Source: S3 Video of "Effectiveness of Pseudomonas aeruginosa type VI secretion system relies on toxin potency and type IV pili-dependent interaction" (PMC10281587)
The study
The authors build P. aeruginosa strains altered in the Gac/Rsm regulatory pathway and in individual toxin immunities, mix attacker and prey strains in colonies, and use imaging and simulations to ask what determines the outcome of competition by the type VI secretion system (T6SS), a contractile machine that injects toxins into neighbouring cells.

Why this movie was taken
It is one of three matching movies (rsmA, retS and rsmA rsmN deletion strains) made to look at the H1-T6SS in single live cells. This one shows the strain lacking both rsmA and rsmN, which encode translational regulators. Red is TssB1, a component of the contractile H1-T6SS sheath, fused to mScarlet-I at its native chromosomal locus. Cells grow on an LB agar surface against cover glass, imaged after about 3.5–4.5 h at 37°C. Single panel, 30 frames, one every 4 s (about 2 min). Field about 15.6 x 13 µm; scale bar 2 µm.

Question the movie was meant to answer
How is the labelled sheath protein distributed in these cells, does this change over time, and in how many cells?

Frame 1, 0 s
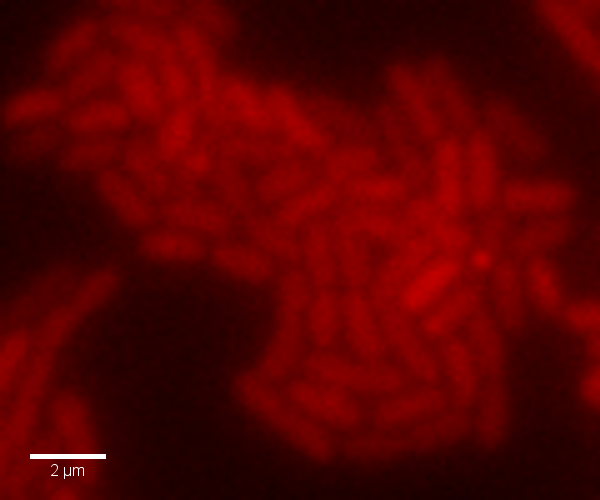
These are *P. aeruginosa* rods packed in a microcolony, each carrying the genes for the H1-T6SS. In this machine, a membrane complex and baseplate anchor in the envelope, and TssB1 and TssC1 polymerise from there into a long sheath around an inner tube tipped with toxins. From other work, the sheath contracts within milliseconds to about half its length, driving the tube into a neighbour (shown in *Vibrio cholerae*, PMC5511345), and ClpV1 then dismantles it so the subunits can be reused. RsmA and RsmN normally bind target mRNAs and restrain H1-T6SS production, so losing both should leave cells well stocked with parts. Whether those parts assemble is a separate question, since in *P. aeruginosa* firing is also controlled post-translationally, by the TagQRST–PpkA pathway that responds to envelope damage and incoming attacks (PMC11323562).

At this moment, TssB1-mScarlet-I is mostly an unassembled cytoplasmic pool: essentially every resolvable cell, about sixty in the field, is filled fairly evenly. Levels vary about two-fold, with one short rod in the right half of the colony the brightest along its whole length, probably from more TssB1 or better focus. Close to it lies one compact focus, the clearest candidate for a sheath, though it could be a contracted sheath, an extended one viewed end-on, or an aggregate. Its persistence or disappearance over the coming frames should help distinguish these.

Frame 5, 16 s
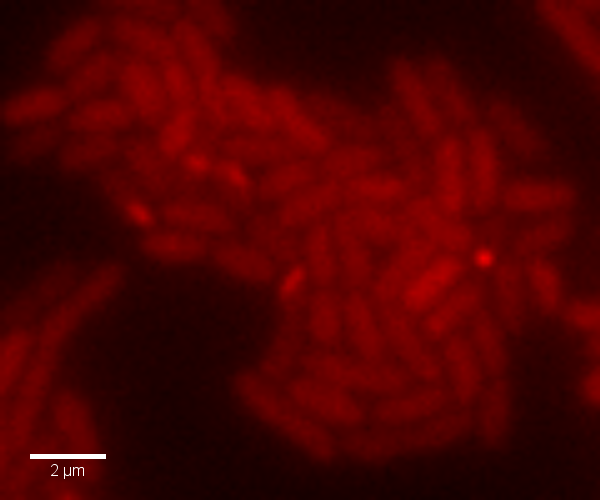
A few cells have begun assembling TssB1 from the dispersed pool into compact structures, most likely H1-T6SS sheaths. A weak spot in the left-hand cluster strengthens into a short streak by 8 s, then dims but remains. A cell at the nearby colony edge gains a streak by 12 s, and by 16 s two more cells have them, one beside the first and one bordering the central gap. In the edge cells, the rest of the cytoplasm looks dimmer as the streak appears, which fits subunits being drawn from a limited pool. Polymerisation takes seconds, and each streak is under about 1 µm, too blurred to tell extended from contracted.

The original focus brightened by 4 s and stays put, making a static aggregate less likely, though an end-on sheath or a focus shift remains possible. Most of the several dozen cells stay diffuse, so ample subunits alone do not set off assembly. Three of the active cells lie close together, perhaps because neighbours provoke one another.

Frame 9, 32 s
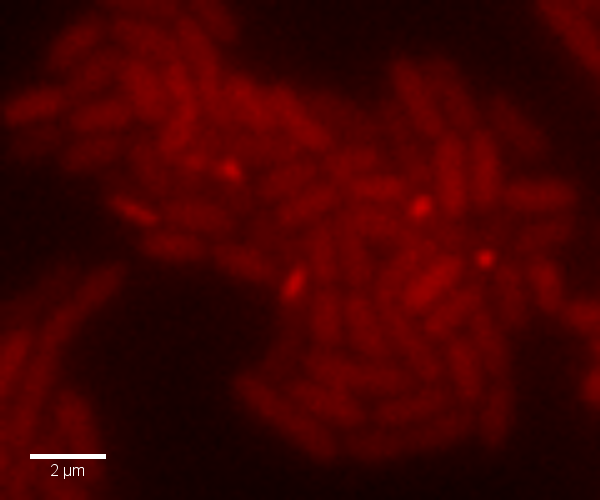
Individual cells are now building and taking down H1-T6SS sheaths at their own pace. A cell in the right half of the colony builds a new structure from its diffuse TssB1, faint by 24 s and compact and bright by 28–32 s. The first left-hand spot fades almost into its cell's background, as expected if ClpV1 were dismantling a fired sheath. Its neighbour's streak strengthens to 24 s, then shrinks to a spot by 32 s, possibly contraction, although 4 s sampling cannot catch firing itself.

In the left-hand edge cell, the compact streak stretches into a thinner one about 1.3 µm long. Once bleaching is allowed for, the structure holds about as much TssB1 as before and the cell's outer end stays dimmer than at the start. One sheath growing longer or tilting into the focal plane is therefore the simplest reading; a round of disassembly should have refilled the pool.

The streak beside the gap persists, and the far part of its cell has lost about a quarter of its diffuse TssB1, so that sheath still holds subunits drawn from the pool. The original focus also persists, so it could still be a stalled sheath or aggregate. Most cells remain diffuse. Overall signal has fallen by about a quarter, evenly across cells, which is bleaching rather than TssB1 loss.

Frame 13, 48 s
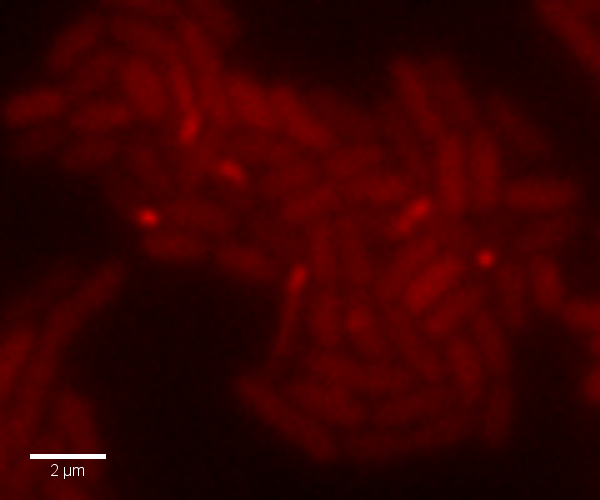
More cells are now committing TssB1 to H1-T6SS sheaths, and single cells pass through different stages. In the left-hand edge cell, the thin, roughly 1.3 µm sheath brightens at its colony-facing end from 40 s and is one compact bright spot there by 48 s, a possible contraction. Yet that spot holds about half as much TssB1 again as the thin streak did, while the rest of the cell dims further. Contraction only rearranges subunits already in the sheath, so this cell must also be recruiting more from its pool, unless part of the sheath was out of focus.

In the right half, the compact structure becomes a streak about 1 µm long at 44 s. The local amount of TssB1 barely changes from 36 s, so this looks like a sheath already built that tilts into view or is rearranged, more than one still growing. The gap-bordering cell keeps its short streak while a thin line over 1 µm long extends from it, perhaps the extended part of the same sheath or a second one.

A previously diffuse cell in the upper left cluster assembles a streak from 36 s near one pole, and its opposite pole dims by about a quarter, again as if the pool were being used up. Another cell, below the centre, gains a weak focus that peaks near 44 s.

The left-hand spot that had shrunk from a streak dims, then returns as a short streak. The original focus has not moved. About seven cells show structures; most remain diffuse.

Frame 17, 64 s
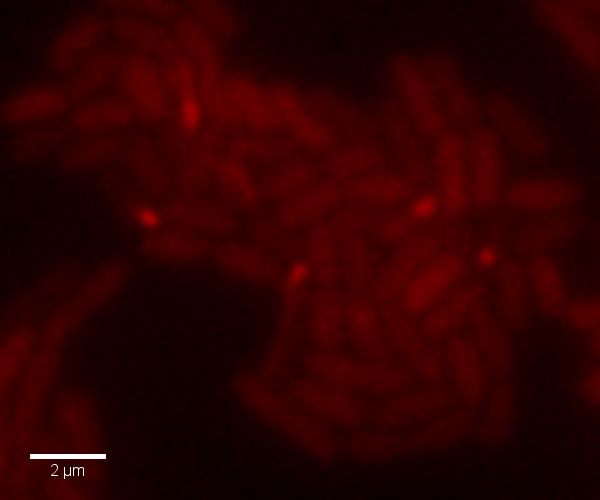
One sheath now gives the best evidence so far of firing. In the right-half cell, the roughly 1 µm streak loses its tail between 56 and 64 s, and its TssB1 gathers into one compact spot at one end while the total in that part of the cell stays the same. Shortening with conserved subunits is what contraction predicts; tilt remains possible, since this structure had already switched from compact to long.

In the upper left cluster, a second streak appears from about 52 s in line with the first. The diffuse signal before assembly shows two rods lying end to end here, so these are probably sheaths in two abutting cells rather than two in one. By 60–64 s the first cell's structure is shorter and brightest right against the shared border, possibly also contracted, and its far pole stays depleted. In other work, neighbouring *P. aeruginosa* assemble H1-T6SSs towards each other, called duelling (PMC11323562), and this pair would fit.

In the gap-bordering cell, the thin line fades by 56 s as the compact end brightens slightly, which fits contraction into that end. A faint trace of the line is back by 64 s, so tilt or rapid rebuilding is also possible.

The left-hand edge spot lasts all 16 s, so ClpV1 has not yet cleared it if it is contracted. The other left-hand streak thins to a faint curve, and the weak focus below the centre largely disperses. The original focus persists; most cells remain diffuse.

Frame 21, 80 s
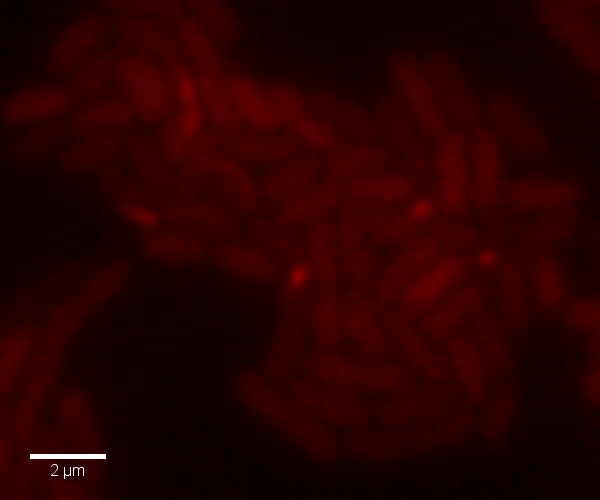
Some older H1-T6SS sheaths are now being taken apart, and their TssB1 visibly returns to the cytoplasm. In the left-hand edge cell, the compact spot gives way from about 72 s to a dimmer streak reaching toward the colony edge. The structure loses roughly a third of its signal while the outer end of the cell, depleted until 68 s, brightens by about a quarter and the whole-cell total stays level. That favours disassembly and recycling over a new sheath growing, with ClpV1 the likely agent.

The upper left pair shows the same in one partner. The two structures lie in line, one on each side of the shared border, and are clearest as separate pieces at 72–76 s. In the lower cell, the piece then dims as the far pole refills. In the upper cell, the streak has shortened to a bright spot toward the border by 72–76 s, possibly contraction in its turn.

The right-half cell's compact structure stays bright to about 72 s, then dims by 80 s, consistent with ClpV1 recycling a contracted sheath. The faint left-hand curve sinks almost into cytoplasmic signal.

The gap-bordering cell's thin line is plain again at 68–76 s and fades by 80 s, while its compact end stays bright. Repeated extension beside a fixed compact end could be successive rounds at one site or a sheath tilting in and out of view. The original focus persists. No new cell clearly joins; most remain diffuse.

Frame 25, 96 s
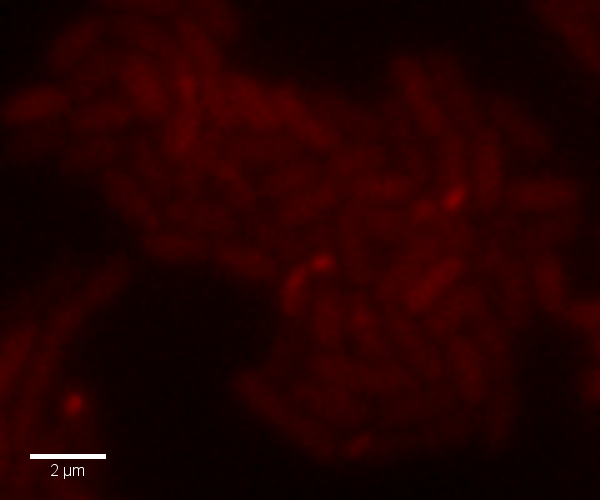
H1-T6SS activity is now passing to new cells as several older sheaths are taken apart. Three previously diffuse cells assemble bright TssB1 structures between 88 and 96 s: one beside the right-half cell, one next to the gap-bordering cell, and one in the separate lower-left cluster. In the first and last, the rest of the cytoplasm dims while an untouched neighbour of the first does not, again fitting a limited subunit pool. A weak streak also appears at the colony's lower edge, and the weak focus below the centre briefly returns.

Two of the three adjoin already active cells. In other work, *P. aeruginosa* answers a neighbour's T6SS strike with its own, so provocation is possible. The lower-left cell shows no such active neighbour, but H2-T6SS strikes, which trigger H1-T6SS assembly in other work (PMC11323562), would be invisible here.

The left-hand edge streak vanishes by about 88 s, and that cell's pool is back to its starting level by 92 s, a full round of assembly and recycling. The lower partner of the upper left pair has also dispersed, whereas the upper partner brightens again at 88–92 s. The right-half spot is reduced to a faint remnant. The original focus, bright until about 84 s, is gone by 96 s, which argues against a permanent aggregate, barring focus drift. The gap-bordering compact end stretches into a curved streak with about the same total TssB1, so it is probably extending or tilting rather than being dismantled.

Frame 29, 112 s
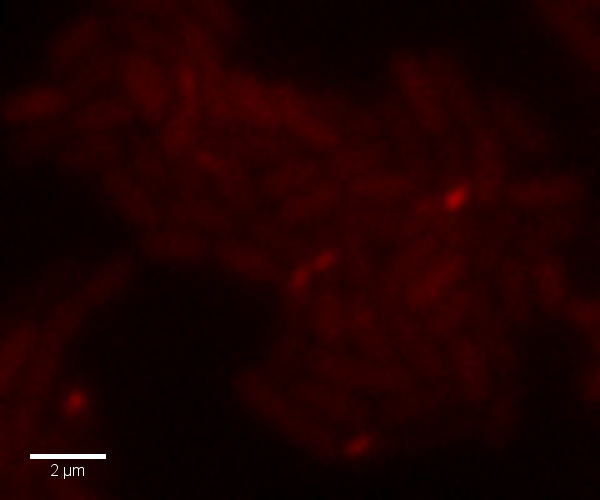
The cells that began building around 88–96 s are now adding to their H1-T6SS structures at the expense of their own cytoplasm, and few others are joining. The cell at the colony's lower edge steadily gathers TssB1 into a short, bright streak, confirming the weak one seen at 96 s as real assembly, and the far part of that cell falls to about two-thirds of its earlier level. The cell beside the right-half cell brightens to about 104–108 s and then holds, with its far end dimmed by more than a quarter. Its streak stays under 1 µm, so loading of an extended sheath and persistence of a contracted one both fit. The lower-left spot also persists, without an obvious active neighbour.

The right-half cell keeps only a faint remnant. Most of its spot had gone by about 84 s, so clearance was quick at first and then tailed off, still consistent with ClpV1-driven recycling. The gap-bordering cell's curved streak shortens toward its active neighbour, brightening at 104 s and then losing signal by 112 s. Contraction followed by disassembly is possible, but tilt remains an alternative.

At 112 s weak structures reappear at two earlier sites, in the upper partner of the upper left pair and where the first left-hand spot had been, perhaps new rounds at the same place. About five cells hold clear structures, and most remain diffuse.

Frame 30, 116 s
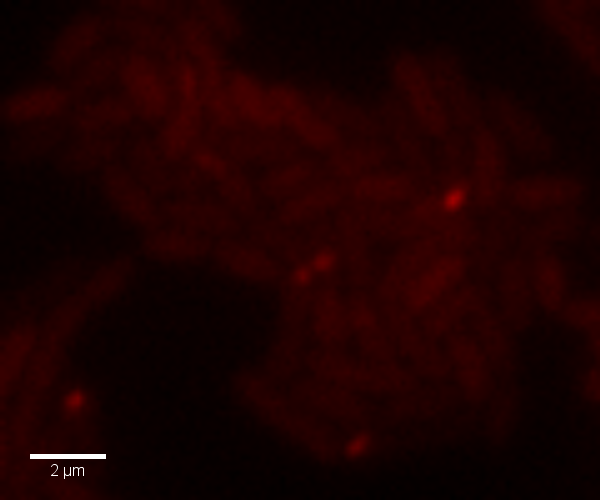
The paired cells beside the gap are still remodelling their H1-T6SS sheaths, while the other active cells barely change over these last 4 s. The gap-bordering cell's short streak of TssB1 shrinks to a small spot and loses about a fifth of its signal without its brightest point rising, and the far part of the cell brightens slightly. Subunits leaving the structure fits ClpV1 dismantling a sheath that has already fired better than fresh contraction, which should keep the same subunits together. Its neighbour's streak becomes rounder, so a slight focus shift could also contribute. The structures beside the right-half cell, at the lower edge and in the lower-left cluster persist, so any contracted sheaths there are not yet recycled.

Over two minutes, about a dozen of roughly sixty cells built visible structures, with different cells active at different times and about five at the end. In other work, about 15% of *retS*-deleted cells showed H1-T6SS dynamics (PMC11323562), so this is a similar order of activity. Without RsmA and RsmN, nearly all cells hold TssB1, but assembly remains sporadic. The short rod with the most diffuse TssB1 never assembled anything visible, which suggests that a post-translational trigger, not supply, decides when a cell builds. This movie alone cannot show how far the deletions raised that activity.

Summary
The H1-T6SS builds a sheath of TssB1 and TssC1 from a cytoplasmic pool. From other work, contraction drives out a toxin-tipped tube and ClpV1 recycles the sheath. Here, without RsmA and RsmN, nearly every resolvable cell held diffuse TssB1 at 0 s, with one clear focus. By 16 s a few cells had gathered TssB1 into short streaks, and by 48 s about seven showed structures, some over 1 µm long. The best firing candidate is the right-half cell, whose streak shortened to a spot between 56 and 64 s with its local TssB1 conserved. The left-hand edge cell also compacted by 48 s, but gained TssB1 as it did so. Neither is certain, because contraction takes milliseconds, frames are 4 s apart, and sheaths can tilt. From about 68 to 96 s several older structures dispersed and, in two cells, the depleted cytoplasm refilled, direct support for recycling. New cells assembled theirs from about 88 s, and about five held structures at 116 s. Most cells stayed diffuse throughout, including the one with the most TssB1, so ample subunits alone did not trigger assembly; post-translational gating probably decides when cells build.

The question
TssB1 is mainly diffuse in nearly all cells (0 s), with compact spots or streaks in a minority. The distribution changes over seconds in that minority: structures appear, lengthen, compact or vanish (compare 32, 64, 96 and 116 s). About a dozen of roughly sixty cells formed structures over two minutes, mostly four to seven at once after 20 s and fewer near 84–88 s. The movie answers distribution and change clearly. It answers cell number only partly, since blurred borders, a single focal plane and weak foci make the count approximate. Diffuse signal fell by nearly two-thirds, evenly across cells, which is bleaching and not TssB1 loss. In the matching single fields, the *retS* mutant showed about eight to ten active sites, while the *rsmA* mutant showed one adjoining pair of foci that faded within about 16 s. One field per strain, with different exposure and noise, cannot rank them. Firing frequency, and any increase caused by the deletions, cannot be judged from this movie alone.

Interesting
1. A sheath borrows a substantial share of its cell's TssB1 and gives it back. In the left-hand edge cell, the outer cytoplasm fell by about a third by 48–68 s and was fully restored by 92 s as the structure dispersed, with the whole-cell total nearly constant; the lower cell of the upper left pair did the same, while untouched cells stayed flat. Late builders show the first half (96–116 s). Moderate to high confidence. Test: bleach-corrected z-stacks while varying TssB1 and TssC1 supply.

2. Structures form over about 15–20 s and last tens of seconds: the original focus grew to about 20 s, stayed until about 84 s and was gone by 96 s, and the right-half spot lost most of its signal between 72 and 84 s. In other work, single sheaths took about 21 s to assemble and lasted about 140 s (PMC6657622), so such persistence need not mean stalling. Moderate confidence, since some spots could be end-on sheaths. Test: faster two-colour imaging with ClpV1, plus a *clpV1* deletion.

3. Active cells sometimes adjoin, with structures meeting at a shared border in the upper left pair (52–80 s) and beside the gap (92–116 s), as in duelling. RsmA also restrains the H2-T6SS, and H2-T6SS strikes provoke H1-T6SS assembly in other work (PMC11323562), so unlabelled H2-T6SS firing could start these episodes, including in the lower-left cell with no visibly active neighbour. Low confidence. Test: compare pairing with randomised positions, label the H2-T6SS, and image strains lacking the TagQRST–PpkA sensing pathway.

